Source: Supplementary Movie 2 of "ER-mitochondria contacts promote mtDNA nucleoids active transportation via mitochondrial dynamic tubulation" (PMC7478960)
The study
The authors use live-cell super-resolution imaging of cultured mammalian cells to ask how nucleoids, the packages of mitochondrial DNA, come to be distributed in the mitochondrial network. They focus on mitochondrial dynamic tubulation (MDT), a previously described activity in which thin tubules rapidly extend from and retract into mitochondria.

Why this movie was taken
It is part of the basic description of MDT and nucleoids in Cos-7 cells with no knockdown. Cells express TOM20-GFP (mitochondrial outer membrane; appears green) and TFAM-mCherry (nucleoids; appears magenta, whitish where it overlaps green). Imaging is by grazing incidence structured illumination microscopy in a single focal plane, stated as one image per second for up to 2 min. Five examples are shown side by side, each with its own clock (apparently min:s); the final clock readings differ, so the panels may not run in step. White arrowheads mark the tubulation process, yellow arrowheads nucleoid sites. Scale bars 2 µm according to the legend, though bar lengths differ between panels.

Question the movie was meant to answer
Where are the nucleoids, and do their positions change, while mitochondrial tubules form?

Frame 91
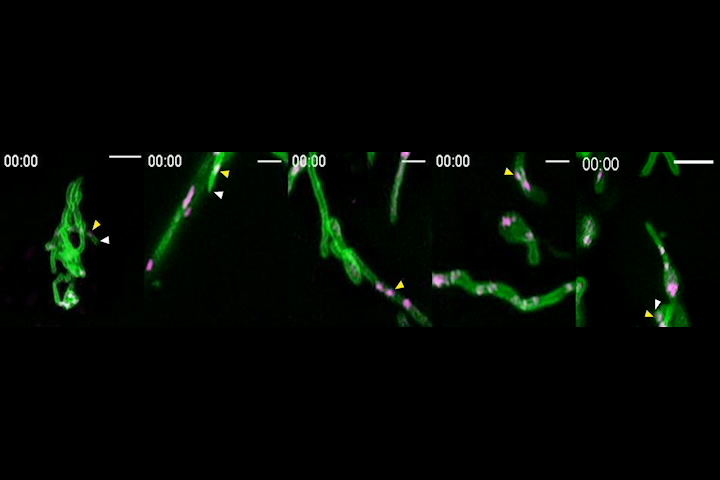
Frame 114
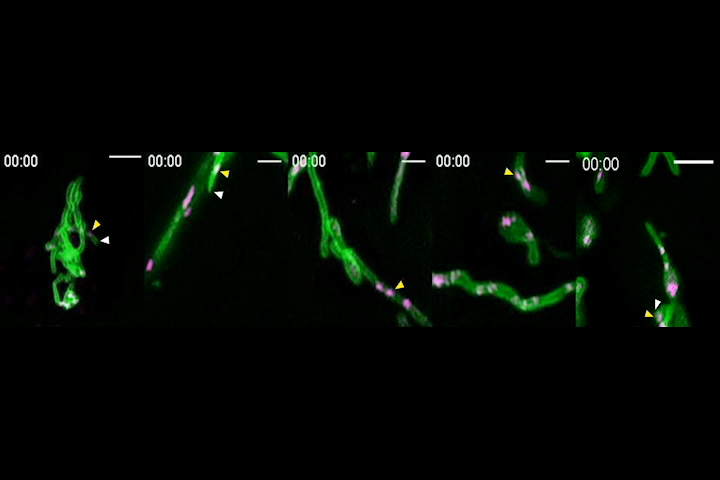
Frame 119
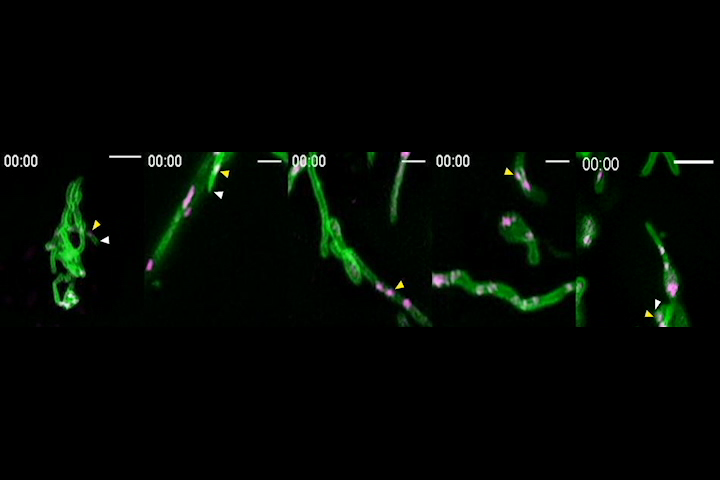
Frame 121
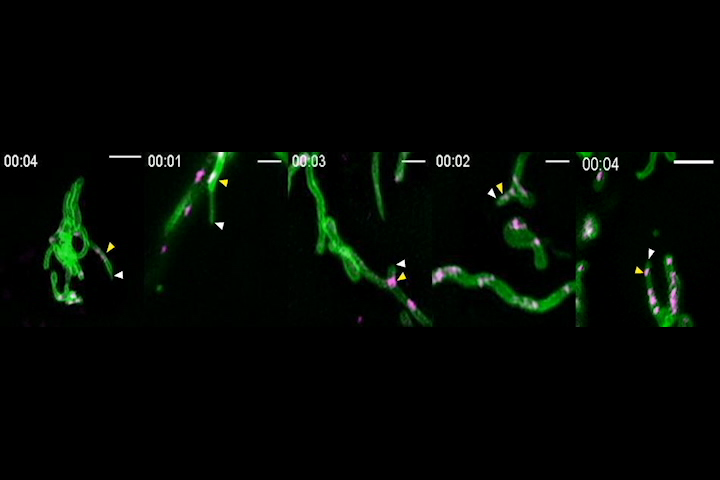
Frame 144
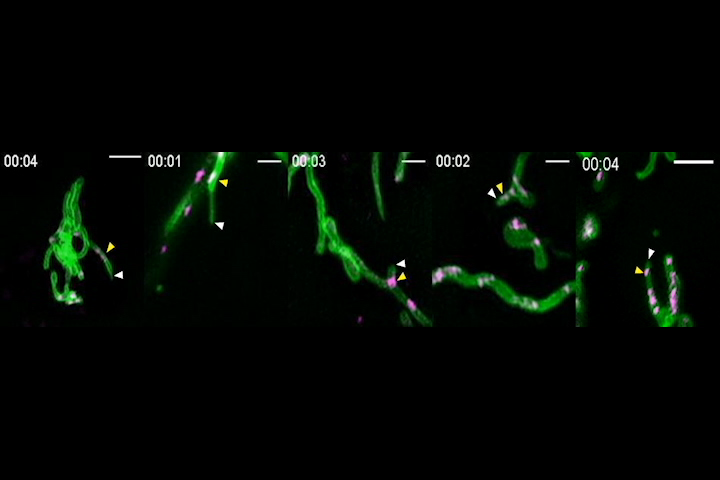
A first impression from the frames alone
Nucleoids enter newly drawn tubules and end at or near the marked tip, instead of staying in the parent body. Seen: each marked tubule carries a TFAM focus or streak that starts near its base and travels outward by micrometres in seconds. By the last clock reading the marked TFAM lies at or close behind the marked tip in all five. Known: nucleoids are matrix bodies with no known motor contact outside the organelle, and motors such as KIF5B can pull tubules along microtubules. Inference: tubulation can deliver mtDNA to new positions, possibly through a link from motor across both membranes to the nucleoid. The examples were selected, and faint membrane continues beyond the marked tips in the second and fifth.

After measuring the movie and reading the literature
Mitochondrial DNA rides into new mitochondrial tubules
In five chosen examples a packet of mitochondrial DNA moves out along a newly drawn mitochondrial tubule and stops near its marked tip; this is the source paper's own main result, and many other tubules carry no packet.

What this movie cannot show comes first. It does not prove that nucleoids prefer tubule tips. Random placement along the five selected tubules gives p = 0.031 for the marked tips, but 0.10 if the end of visible membrane is used. Nor does it test what moves them.

What it does show is movement. Mitochondria throw out thin tubules within seconds, and packets of mitochondrial DNA (nucleoids) could either stay in the parent body or go along. The file holds only six distinct images. In 5 of 5 panels the marked TFAM focus moves outward along the tubule and finishes about 0.3-0.7 µm from the marked tip.

Three details temper this. In panels 2 and 5 the tubule runs ahead, the gap widens, and the nucleoid then closes on the marked tip. Other nucleoids stay behind: a second focus in panel 1 keeps its place while the leader travels. In the same two panels faint membrane signal continues beyond the marked tip; if it belongs to the tubule, panel 5's nucleoid is still about 2.5 µm or more from the end. It could also be another mitochondrion. Scale bars in panels 2-4 appear to stand for about 1 µm rather than 2 µm.

Entry is not universal. Movie 5 repeats it in one tubule; both tubules in Movie 1 leave the nucleoid at the base. By the paper's table 24 of 59 tubules held a nucleoid, and about 34% of control events moved mtDNA.

The best-supported reading, limited to such tubules, is that tubulation carries some nucleoids to new places. A link from kinesin through both membranes is inferred. The paper supports it with co-immunoprecipitation, colocalisation and Mic60 knockdown, yet knockdown also swells nucleoids beyond 1 µm, which might block entry by size. Flow of matrix or inner membrane into a widening tubule remains a serious rival, although I found no consistent drop in outer-membrane signal at the nucleoid.

The finding is the paper's headline, drawn from these very examples in Fig. 1 and Supp. Fig. 2: 57% of base nucleoids enter, 88% of those tracked end at the tip, and uncoupled motion is described. Supp. Fig. 4 adds cells lacking fission or fusion factors. PMC10998583 later reports tubule fragments with and without mtDNA. Nothing of the finding is left as new; only small cautions about tip marking, chance and scale remain.

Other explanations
1. Passive carriage by inner-membrane or matrix flow as the tubule fills and widens: about 0.45 as the main force. For: gaps open and close in panels 2 and 5; the authors say the nucleoid enters after the thin tubule widens. Against: still and moving foci share panel 1's tubule; Mic60 loss lowers transport from about 34% to about 8% of events, though knockdown also enlarges nucleoids, so size exclusion could explain it; no consistent step at the nucleoid.
2. Selection plus chance nearness to tips: about 0.4 as a contributor to the tip claim. A check: p = 0.031 to marked tips, 0.10 to visible ends. It cannot produce the outward tracks.
3. Tip misplacement from shallow illumination or cropping: about 0.7 for panels 2 and 5. Against: the faint signal may be another out-of-focus mitochondrion.
4. Different foci mistaken for one: possible in panel 1 at 7 s; order is consistent elsewhere. About 0.1.
5. Green bleed-through: parent membrane shows in red, but foci are much brighter. Below 0.05.

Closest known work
PMC7478960 (source; opened): same data and same claim, with counts and perturbations. Nothing of the finding is left as new.

PMC10998583 (passages opened): COS-7 tubules that extend and break off; 55.4% of spontaneous tubule fragments carry TFAM, 44.6% do not; 18.95% of spontaneous tubulations separate inner from outer membrane. It credits the source paper. Differs in studying fission and pulling force.

PMC3654481 (passages opened): yeast nucleoids at ER-linked division sites and new tips; cites mammalian tip localisation. Differs: division, not tubule extension.

PMC8610998 and PMC5595809: abstracts only. PMC4650629 (Wang 2015): not available.

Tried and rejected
Tip preference as a proven result: random placement gives p = 0.031 (marked tips), 0.10 (visible ends), 0.61 (fourth image); control detected at 0.0001. Foci counts per tubule were set by eye.
Brightness or width step at the nucleoid: distal/proximal ratios 0.36-1.21 with no consistent excess over other positions; it dips in panel 1 at 5 s, panel 2 at 2 s and panel 5 at 20 s only. Weak test because of arrowheads and defocus.
Universal entry: rejected by Movie 1 (2 of 2 stay) and 35 of 59 tubules without a nucleoid.
Panel 5's marked final tip as the true end: not accepted.
Automatic centroids in Movie 1 also picked up clock digits, so I rely on the images there.

